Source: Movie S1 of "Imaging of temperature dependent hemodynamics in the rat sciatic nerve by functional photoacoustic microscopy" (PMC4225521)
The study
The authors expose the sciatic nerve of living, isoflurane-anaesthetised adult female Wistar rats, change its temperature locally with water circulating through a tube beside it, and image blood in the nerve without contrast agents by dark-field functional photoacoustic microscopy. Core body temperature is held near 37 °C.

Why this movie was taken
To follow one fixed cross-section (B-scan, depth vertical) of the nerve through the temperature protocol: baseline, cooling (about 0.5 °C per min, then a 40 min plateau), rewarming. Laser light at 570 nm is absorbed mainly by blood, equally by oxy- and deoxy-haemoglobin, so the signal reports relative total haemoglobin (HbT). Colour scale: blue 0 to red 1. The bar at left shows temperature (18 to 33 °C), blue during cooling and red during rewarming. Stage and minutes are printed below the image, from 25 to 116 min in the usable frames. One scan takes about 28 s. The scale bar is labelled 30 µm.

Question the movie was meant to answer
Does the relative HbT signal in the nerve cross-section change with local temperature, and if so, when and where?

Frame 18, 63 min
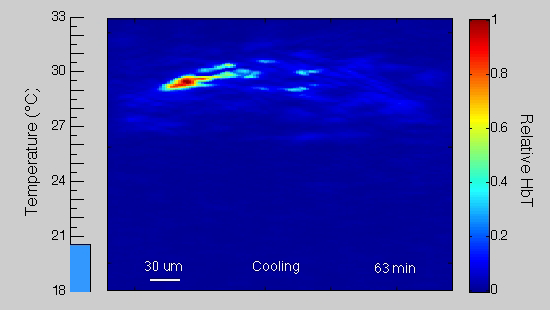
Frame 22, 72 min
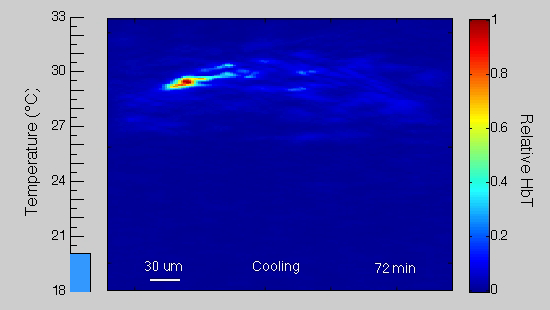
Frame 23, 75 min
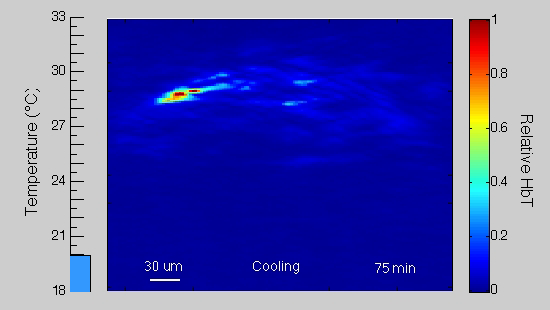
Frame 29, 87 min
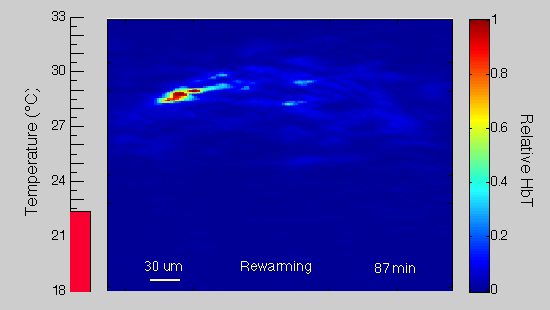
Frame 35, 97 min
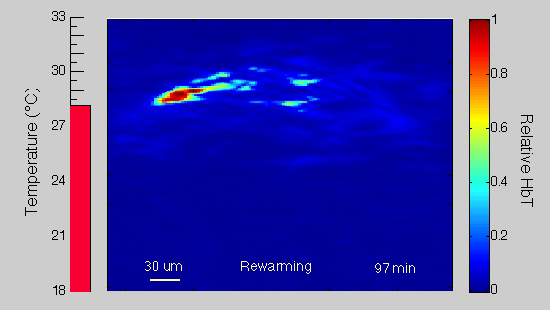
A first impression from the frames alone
The signal turns at once on rewarming although it was still falling and later lags strongly. Seen: the signal is still declining from 75 to 82 min near 20 °C, begins to rise within about 2 to 5 min of the switch to rewarming, yet at 28 °C is only about a third of its 27 min value, against 97% at 28 °C during cooling. Inference: one slow first-order response, or a fixed thermal delay long enough to give this loop, should keep falling for a while after the switch, because it had not settled. A prompt turn plus a long lag needs at least two processes, for example a fast response to warming with slow relaxation of constriction, or a change tied to the protocol stage such as display scaling. The photoacoustic response rising with temperature could supply a small prompt upturn.

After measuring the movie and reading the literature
Nerve rewarming turn is probably a display effect
The blood signal's prompt upturn on rewarming, and its later lag, are there on screen, but both are closely reproduced by showing one unchanging picture through a changing colour scale, so this movie cannot time the blood response.

When a cooled nerve is rewarmed, its small vessels might reopen at once, or constriction might outlast the cold. The first reader saw both: a signal still falling at 82 min, rising as rewarming began, yet far below its cooling value at the same temperature. The displayed numbers agree. Crown signal falls from 0.068 at 75 min to 0.053 at 82, then reaches 0.055 at 84 and 0.070 at 91 min. Near 28 °C it is 35% of its 27 min value on rewarming, against 96% on cooling.

The raw scans that would settle the cause are not available. What the movie offers is this. All 36 distinct frames tested, 17 in the first half and 19 in the second, are closely described as one fixed picture per half passed through a single monotone brightness curve, with median error under a quarter of a colour step. The main-vessel side and the crown side share that curve. Vessels of different size and depth should not agree so exactly. Background holding no visible vessel falls, turns and lags with them. Nothing moves by more than 0.02 pixel within a half.

The movie carries its own control. Between 72 and 75 min the picture jumps about 12 pixels and the background pattern is lost; frames 1 and 45, aligned, fail the one-curve test. The switch at 82 to 84 min is no such change.

Some measurements count against this reading. The second half fits less well, with R2 below 0.96 in frames 27 to 35, and single bins near saturation disagree. From frame 26 to 27 alone, a plain 13% gain fits fairly well. Simulated fresh scans with falling gain showed that heavy compression can preserve background pattern and that R2 can still be high, so neither is proof. They did not reproduce the movie's smaller errors, or its five- to six-fold change in background level.

The best account is therefore that two stored scans were shown through a changing colour scale beside an unchanged bar. Which step did this, and why, is untested; an illustration of the averaged curve is possible. Changes of a few per cent could be hidden.

The paper's averaged Figure 3B shows blood signal trailing temperature on rewarming, but nearly level before the switch and sampled every ten minutes. A modest lag may be real; the prompt turn has no independent support. The two-process inference should be dropped for this movie.

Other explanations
1. Fast warming response plus slow relaxation of constriction. FOR: prompt turn and lag on screen. AGAINST: left and right sides and vessel-free background obey one curve, and no tissue moves. 0.02 as the cause of the movie's turn; whether it happens in the animal is untested.
2. Photoacoustic response rising with temperature. FOR: a real effect; PMC5861112 simulates 1.5% per °C for the medium. From frame 26 to 27 a plain gain of 1.13 fits fairly well (R2 0.966). AGAINST: the fit worsens as warming goes on (0.940 to frame 28, 0.906 to 31, 0.819 to 35), and streaks rise 25% for 1.4 °C. 0.01.
3. Fresh scans with changing gain, coupling or laser energy, then compression. FOR: a check shows codecs can hold noise patterns. AGAINST: gain is linear, the movie's relation is kinked; residuals are too small. 0.02.
4. Per-frame normalisation of fresh scans. FOR: some vessel pixels reach 1.0 in every frame. AGAINST: also linear; lower signal would raise the relative noise, whereas it falls. 0.02.

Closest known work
PMC4225521 (source, opened): nearest. Same experiment, and Figure 3B plots HbT trailing temperature on rewarming. Not there: a prompt turn, or any remark on display. PMC8105374 (opened): human facial skin cooled for 30 min; some lowest surface Hb values came 15-30 min after cooling ended, with recovery by 60 min. Same: delayed Hb recovery. Differs: skin, human, spectrophotometry. PMC5861112 (opened): photoacoustic response and temperature, rival 2 only. What is left as new: nothing biological; only that the movie is unsuitable for timing. No comment on it turned up in six searches.

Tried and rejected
Two-process vascular reading: rejected as cause. Linear gain: poor over the second half (R2 0.64-0.94 against frame 45), though fair for the single step 26 to 27 (0.966). Tissue drift at the turn: none. Background correlation as proof: downgraded after the compression simulation. Corner points of the colour scale as proof of a particular tool: only the kink near 0.1 is clear, so not claimed. Injected local change: 20% raised the 90th percentile residual from 0.0136 to 0.0195, 5% to only 0.0141. Correction to my first draft: 38 distinct frames, not 37, and seven repeats.

